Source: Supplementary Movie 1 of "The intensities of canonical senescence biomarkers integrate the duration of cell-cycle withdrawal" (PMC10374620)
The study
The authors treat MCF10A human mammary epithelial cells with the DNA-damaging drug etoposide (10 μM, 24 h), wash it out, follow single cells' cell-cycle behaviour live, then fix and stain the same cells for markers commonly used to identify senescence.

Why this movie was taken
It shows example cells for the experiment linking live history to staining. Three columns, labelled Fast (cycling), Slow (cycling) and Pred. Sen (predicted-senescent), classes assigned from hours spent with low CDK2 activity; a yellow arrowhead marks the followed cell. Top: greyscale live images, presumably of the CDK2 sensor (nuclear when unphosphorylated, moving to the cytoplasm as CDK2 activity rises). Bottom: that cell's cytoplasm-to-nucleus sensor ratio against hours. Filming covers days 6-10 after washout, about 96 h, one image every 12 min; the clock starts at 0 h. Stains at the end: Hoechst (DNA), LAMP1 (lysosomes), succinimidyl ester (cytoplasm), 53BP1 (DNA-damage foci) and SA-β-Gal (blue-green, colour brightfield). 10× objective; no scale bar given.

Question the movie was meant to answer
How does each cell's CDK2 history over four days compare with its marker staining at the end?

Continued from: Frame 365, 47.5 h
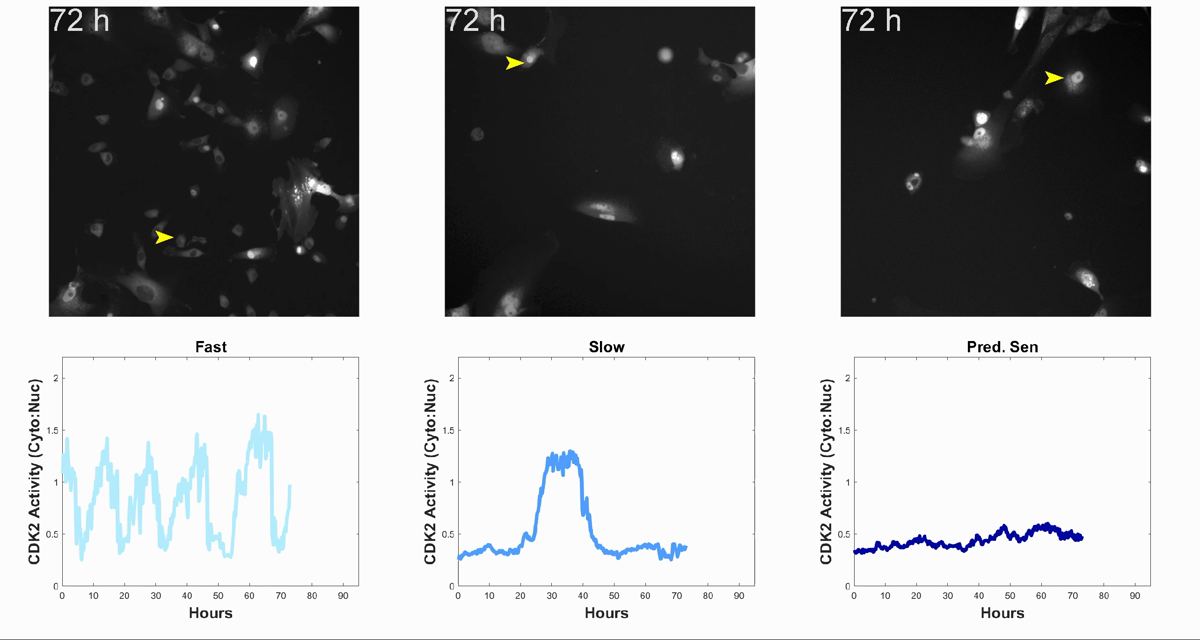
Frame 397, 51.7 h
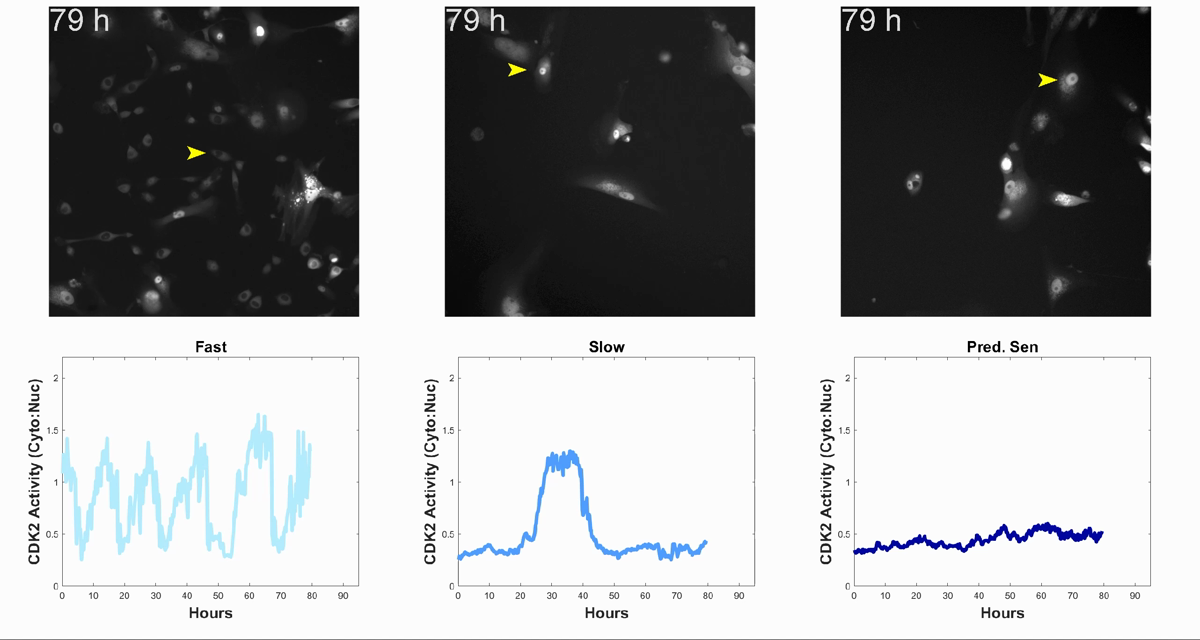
The fast cell has carried its new cycle into high CDK2 activity, about 12 h after its last division. Its sensor ratio goes from about 0.95 to a peak near 1.5 by 76 h on the movie's clock, and is near 1.35 at 79 h, with a nucleus darker than the cytoplasm. The brief plunges between are too sharp and too quickly reversed to be mitotic exits, and the cell never rounds; dim and brushing past small neighbours, it is probably being measured poorly. It is most likely in S or G2.

The slow cell's daughter edges up to about 0.42, still low some 39 h after mitosis, its nucleus bright. Such a rise could precede re-entry, but earlier drifts this small led nowhere. Beside the large-nucleus cell it has almost stopped, moving at about a fifth of its former speed. Because CDK2 was just as low while it roamed, the halt probably reflects contact or adhesion, not arrest itself.

The predicted-senescent cell touches 0.55 and returns to about 0.5. It stays almost in place while a bright neighbour crawls and changes shape. Its sensor-rich nucleus surrounds one large dark gap, probably a nucleolus; enlarged, fused nucleoli are reported in senescent cells, but this alone is not diagnostic.

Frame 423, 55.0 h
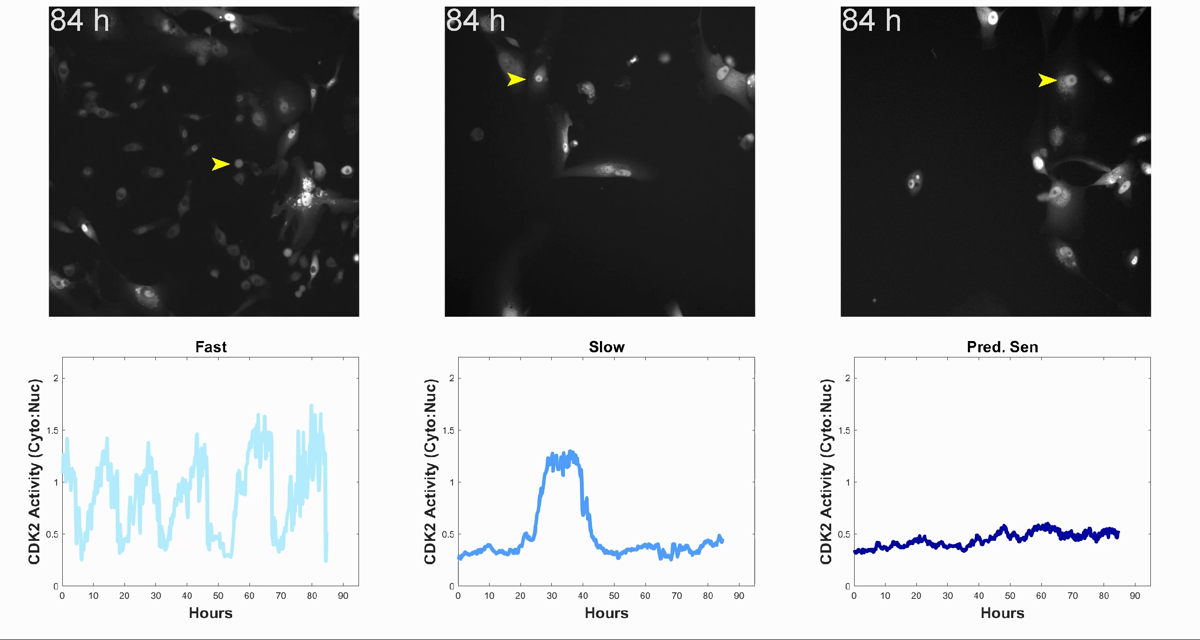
The fast cell is in mitosis again, about 17 h after its previous division. Its sensor ratio peaks near 1.75 at 80 h on the movie's clock and stays high but noisy, while the nucleus remains dark inside a brighter cytoplasm until about 84 h. It then rounds into a small, bright sphere with no nuclear boundary, and the ratio collapses to about 0.25. With the envelope gone this value cannot be read as kinase activity, so only the ratio in re-formed nuclei will show the true reset. The dimmer cell beside it was already alongside before rounding and is therefore a neighbour, not its sister.

The slow cell's daughter touches about 0.48 before easing to 0.43, its highest since settling after mitosis some 44 h ago. This resembles the creep before its mother's re-entry, but p21 could still hold CDK2 below the switch. It stays parked beside the large-nucleus cell.

The predicted-senescent cell stays at about 0.5, its nucleus sensor-rich around the large dark gap. Nearby cells crawl, make contact and stretch into long processes while it stays put, so immobility is not general across its field.

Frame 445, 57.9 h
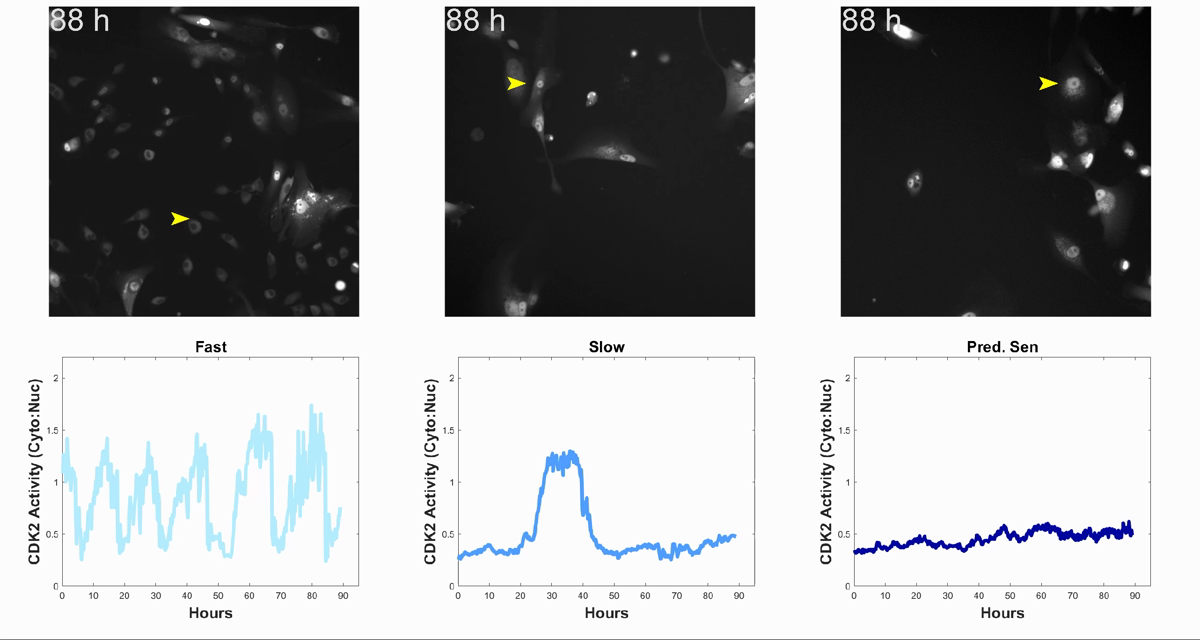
The fast cell completes its sixth division. Two small daughters have formed by 84.8 h on the movie's clock; they pull apart on a thin connecting strand and are separate by about 87 h. The followed daughter's sensor ratio stays at roughly 0.25-0.5 to about 87 h, now a valid reading of low CDK2 in a re-formed nucleus, then rises to about 0.75 near 89 h. CDK2 is probably rebuilding for another cycle, with p21 too scarce to hold it down, although the last points are few and this dim cell is noisy. The daughter crawls quickly away from its sister and past a brighter neighbour with a dark nucleus.

The slow cell's daughter creeps from about 0.43 to 0.48, some 48 h after mitosis. This continues its slow rise without a switch, and an elongated neighbour drawing alongside could contaminate the ratio.

The predicted-senescent cell flickers to 0.6 and returns to about 0.5, its nucleus still sensor-rich. Neighbouring cells shorten their long processes and rearrange their contacts, while its arrest remains unchanged.

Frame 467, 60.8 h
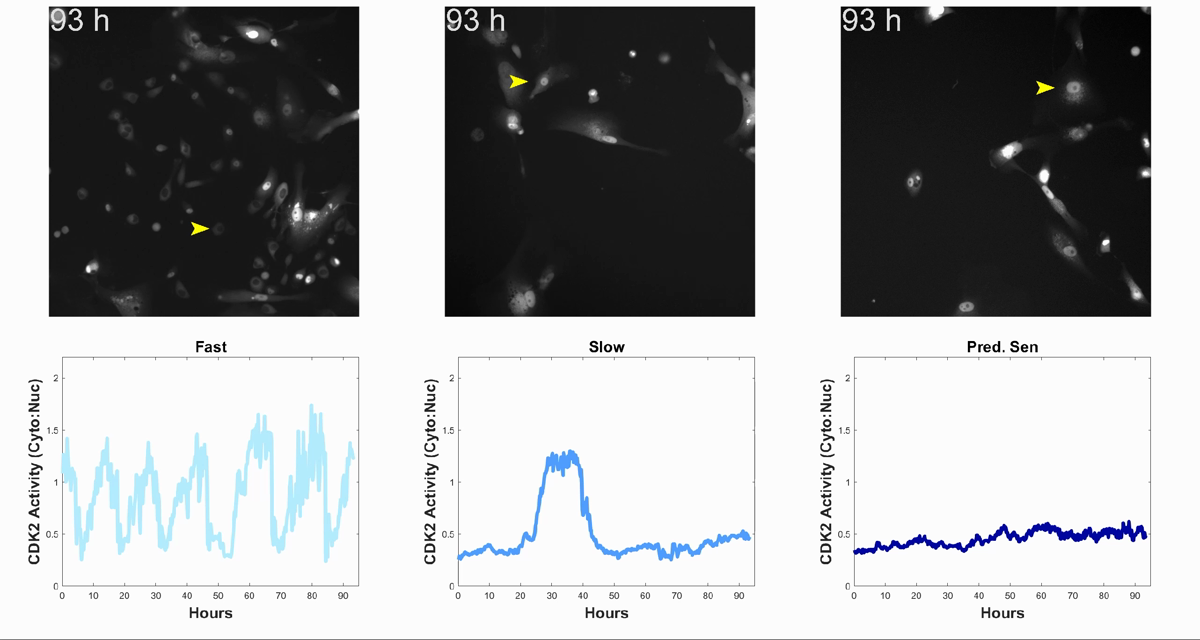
The fast cell has switched CDK2 fully back on, confirming that its last low phase was only a short G1. Its sensor ratio climbs from about 0.75 near 89 h to 1.2-1.35 by 93 h on the movie's clock, roughly 9 h after its division. The cell is dim with a dark nucleus, as expected once sensor is exported, and is probably in or near S phase. It will therefore probably be fixed mid-cycle, after six divisions.

The slow cell's daughter reaches about 0.52 and slips back to 0.45, still without a switch some 53 h after mitosis. It remains in place but spreads a thin sheet of cytoplasm away from the large-nucleus cell. With filming nearly over, its CDK2 level matches the predicted-senescent cell's, so a snapshot now would miss its earlier division; only its history separates them.

The predicted-senescent cell hovers near 0.5, its nucleus still sensor-rich. A bright neighbour crawls past and joins others in a stretched chain, while this cell barely moves.

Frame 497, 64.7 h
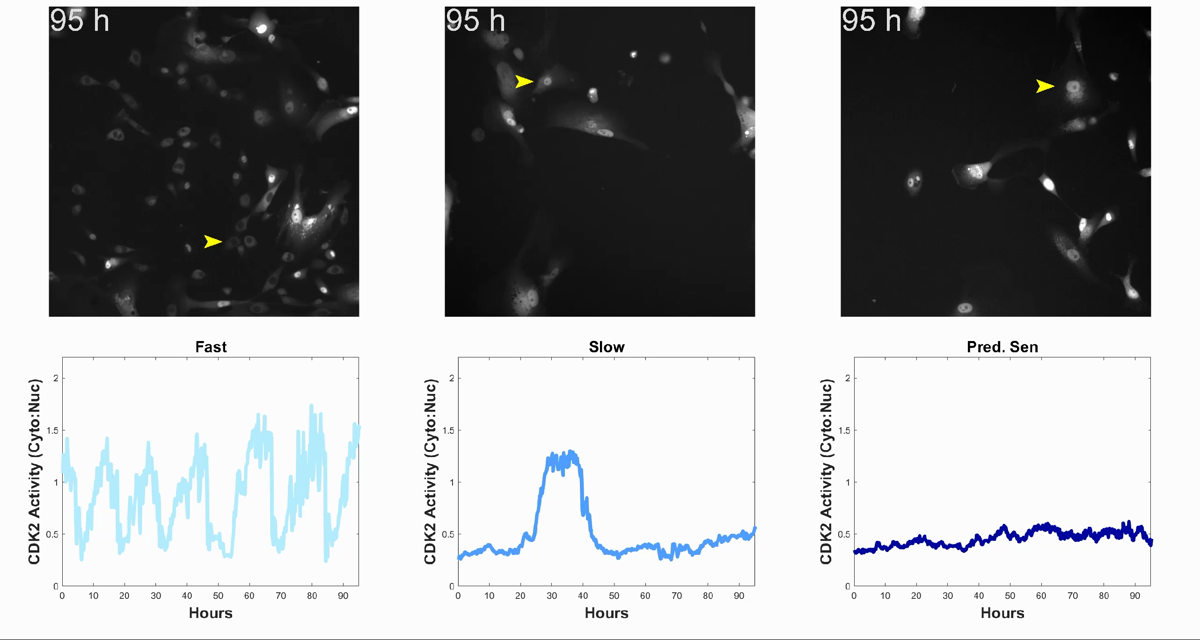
Live filming ends at 95 h on the movie's clock, with the image then held still, so these are the CDK2 states the three cells carry toward fixation. The fast cell's ratio rises from about 1.2 to 1.5, and it remains dim with little nuclear sensor as it crawls up to small neighbours. It is most likely in S or G2, with cyclin E/A-CDK2 well clear of p21.

The slow cell's daughter ticks up to about 0.55, its highest since settling after mitosis some 55 h ago. This could be the start of re-entry, since its mother switched on from about this level, but filming stops too soon to tell.

The predicted-senescent cell slips from about 0.5 to 0.42, its nucleus still sensor-rich, so its earlier upward leak never triggered the switch in 95 h. It now has the lower ratio of the two, yet the gap is small: what distinguishes them is that one lineage divided. The staining can now test whether markers record that difference.

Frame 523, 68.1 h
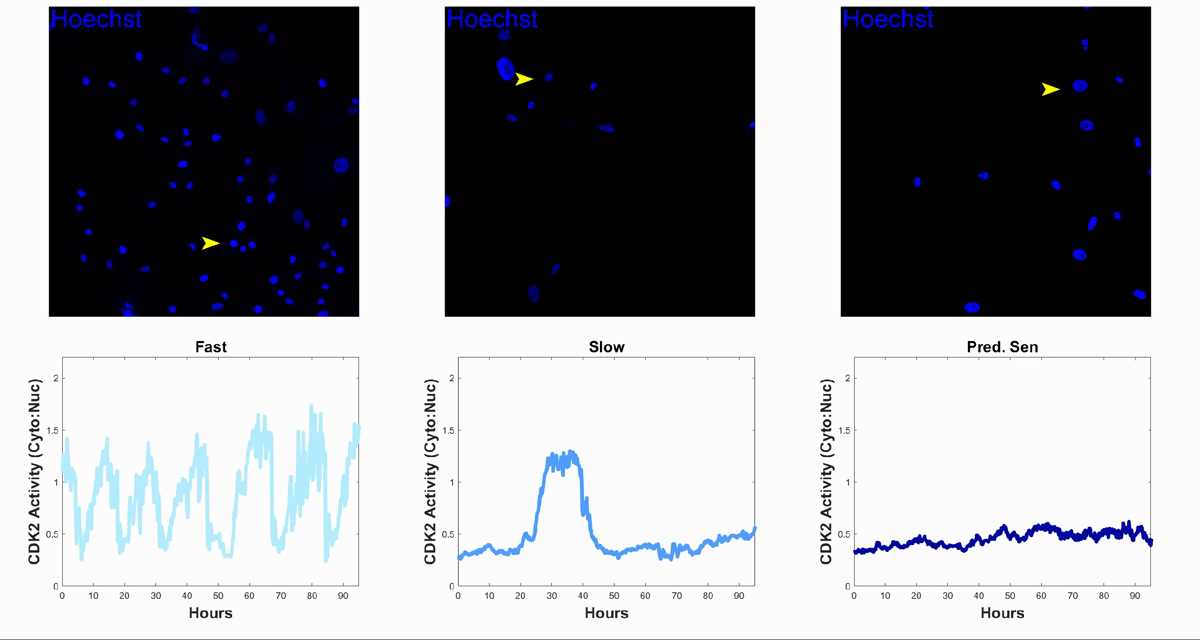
The cells are now fixed, so CDK2 and motility stop being readable, and Hoechst shows the nuclei that each history left behind. The predicted-senescent cell has an oval nucleus about three times the area of the other two followed nuclei. Nuclear enlargement is common in long-arrested cells, which grow without dividing, and can also reflect a 4N genome: after etoposide some MCF10A cells leave G2 without mitosis (PMC12132365). The fast cell's nucleus is small and compact despite its high CDK2, as expected if repeated division keeps size in check. The slow cell's daughter has a nucleus of the same small area, and dimmer, so some 55 h of low CDK2 since mitosis has not enlarged it much.

Nuclear size is not proof of fate: the slow daughter's large neighbour has by far the biggest nucleus in that field, about six times the daughter's, probably polyploid. Staining intensity cannot give ploidy here without known display scaling. The fast cell's field is crowded with small nuclei and the other two are sparse, consistent with local proliferation, though seeding could contribute.

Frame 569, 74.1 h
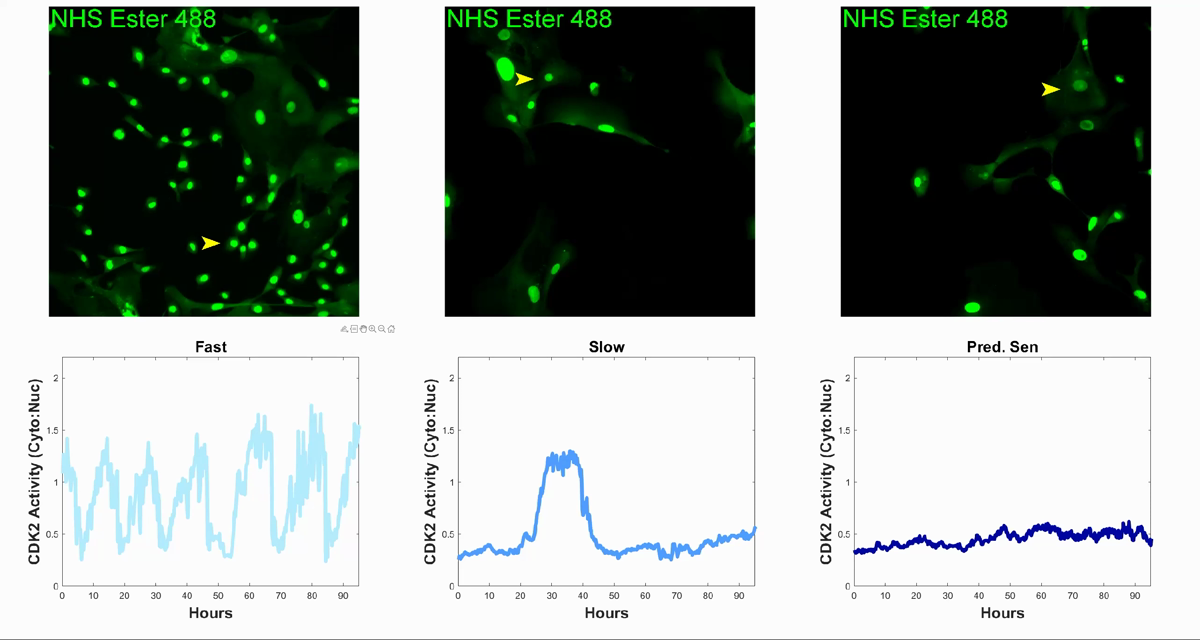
The succinimidyl ester, which reacts with protein amines, now outlines whole cells and shows that the predicted-senescent cell is large in body as well as nucleus. Its cytoplasm forms a broad, faint sheet, while the fast cell is compact with only a thin rim around a bright nucleus. Growth without division could explain the spread, while the fast cell's repeated divisions keep halving its mass. The growth need not be rapid: in related MCF10A work, non-cycling cells make protein more slowly than slow-cycling ones (PMC12132365). Area is not mass, though: the faint sheet and rather dim nucleus may simply mean a flatter cell.

The slow cell's daughter also has a small, bright nucleus. Its cytoplasm is a faint, one-sided sheet extending away from its huge-nucleus neighbour, much smaller than the predicted-senescent cell's, so arrest has let it spread but not become giant. The fast field also contains large, spread cells among the small ones, so this population is still mixed. The fast cell's bright nucleus, despite its high CDK2, suggests protein staining rather than leftover sensor.

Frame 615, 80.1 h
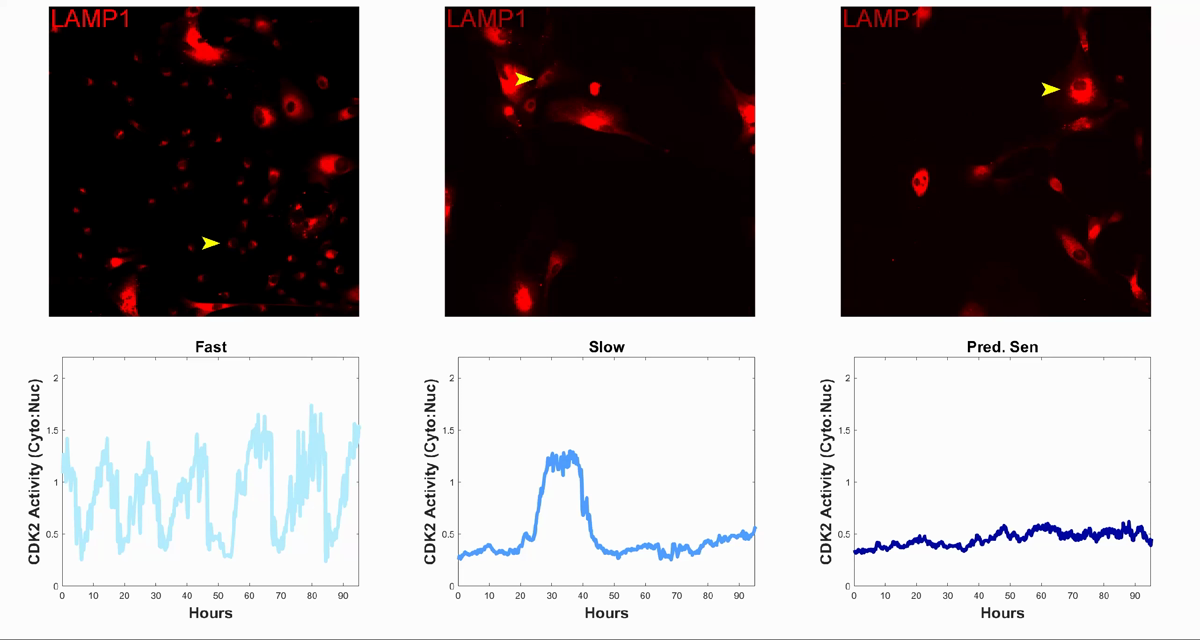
The predicted-senescent cell has built up a large lysosomal compartment: LAMP1, a lysosomal membrane protein, forms a bright, broad zone around its darker nucleus. The fast cell has only a faint rim. The slow cell's daughter is intermediate: an elongated patch within its own cytoplasm, about a third as bright as the predicted-senescent zone but several times the fast cell's rim, if the columns share display scaling. The followed cells thus rank by time since last division, roughly 10 h, 55 h and at least 95 h.

Without division, lysosomes made over days are not shared out between daughters; growth and TFEB/TFE3-driven lysosome genes could add more. Since the predicted-senescent cell's ester-stained cytoplasm was faint, thickness alone probably does not explain its LAMP1.

In the fast field, large spread cells are bright and small ones dim, so LAMP1 may follow cell size as well as arrest. Size is not the whole story, because a compact, isolated neighbour of the predicted-senescent cell has a small nucleus yet equally bright LAMP1. Other neighbours have no traced history, and their signal cannot by itself establish permanent arrest.

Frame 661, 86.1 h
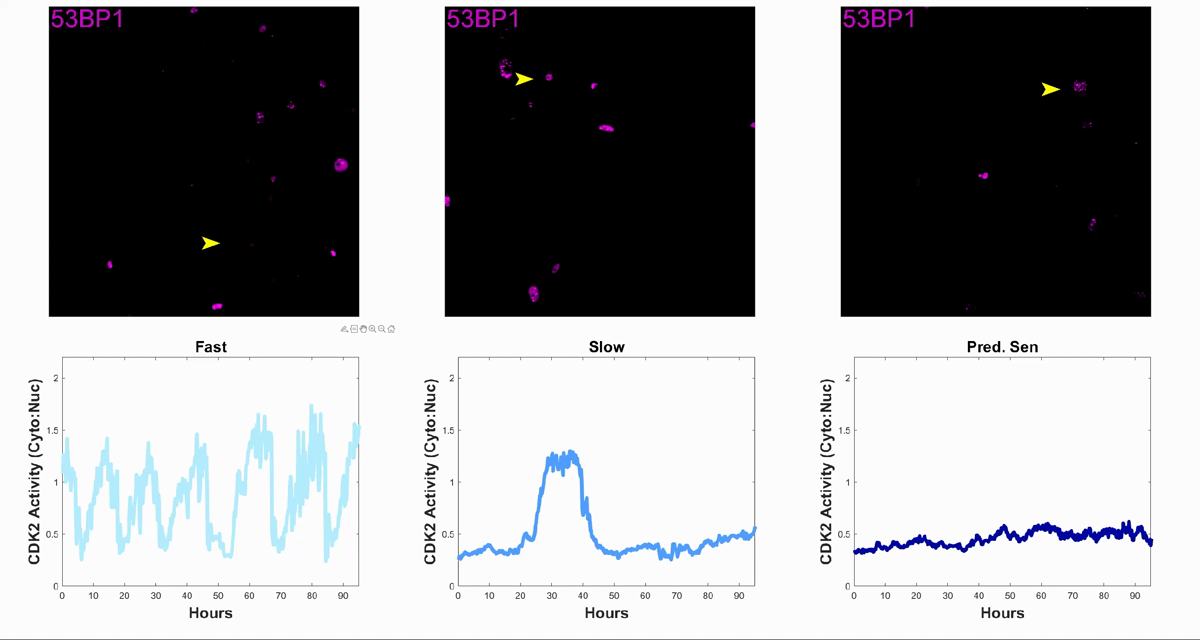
The predicted-senescent cell and the slow cell's daughter both still carry DNA-damage signalling about ten days after etoposide, while the fast cell shows none above background. 53BP1 gathers on ubiquitin-marked chromatin around double-strand breaks. It forms scattered patches across the predicted-senescent cell's large nucleus and fills most of the daughter's small one, brighter per area. Persistent damage of this kind could sustain p53-p21 and keep CDK2 low. In the daughter it fits the earlier guess of inherited damage, since 53BP1 bodies form in G1 around lesions carried through mitosis (PMC5751214), but a nearly nucleus-wide signal is more than a few such bodies, and the stain cannot date the damage.

53BP1 therefore does not rank the cells as LAMP1 does, and does not separate the dividing slow lineage from the cell that never divided. Most small cells in the fast field are also dark, as expected if cells that repaired well proliferated, though weak foci may fall below the display threshold. The daughter's huge-nucleus neighbour is strongly patchy; larger nuclei may simply contain more foci, which cannot be counted reliably at 10×.

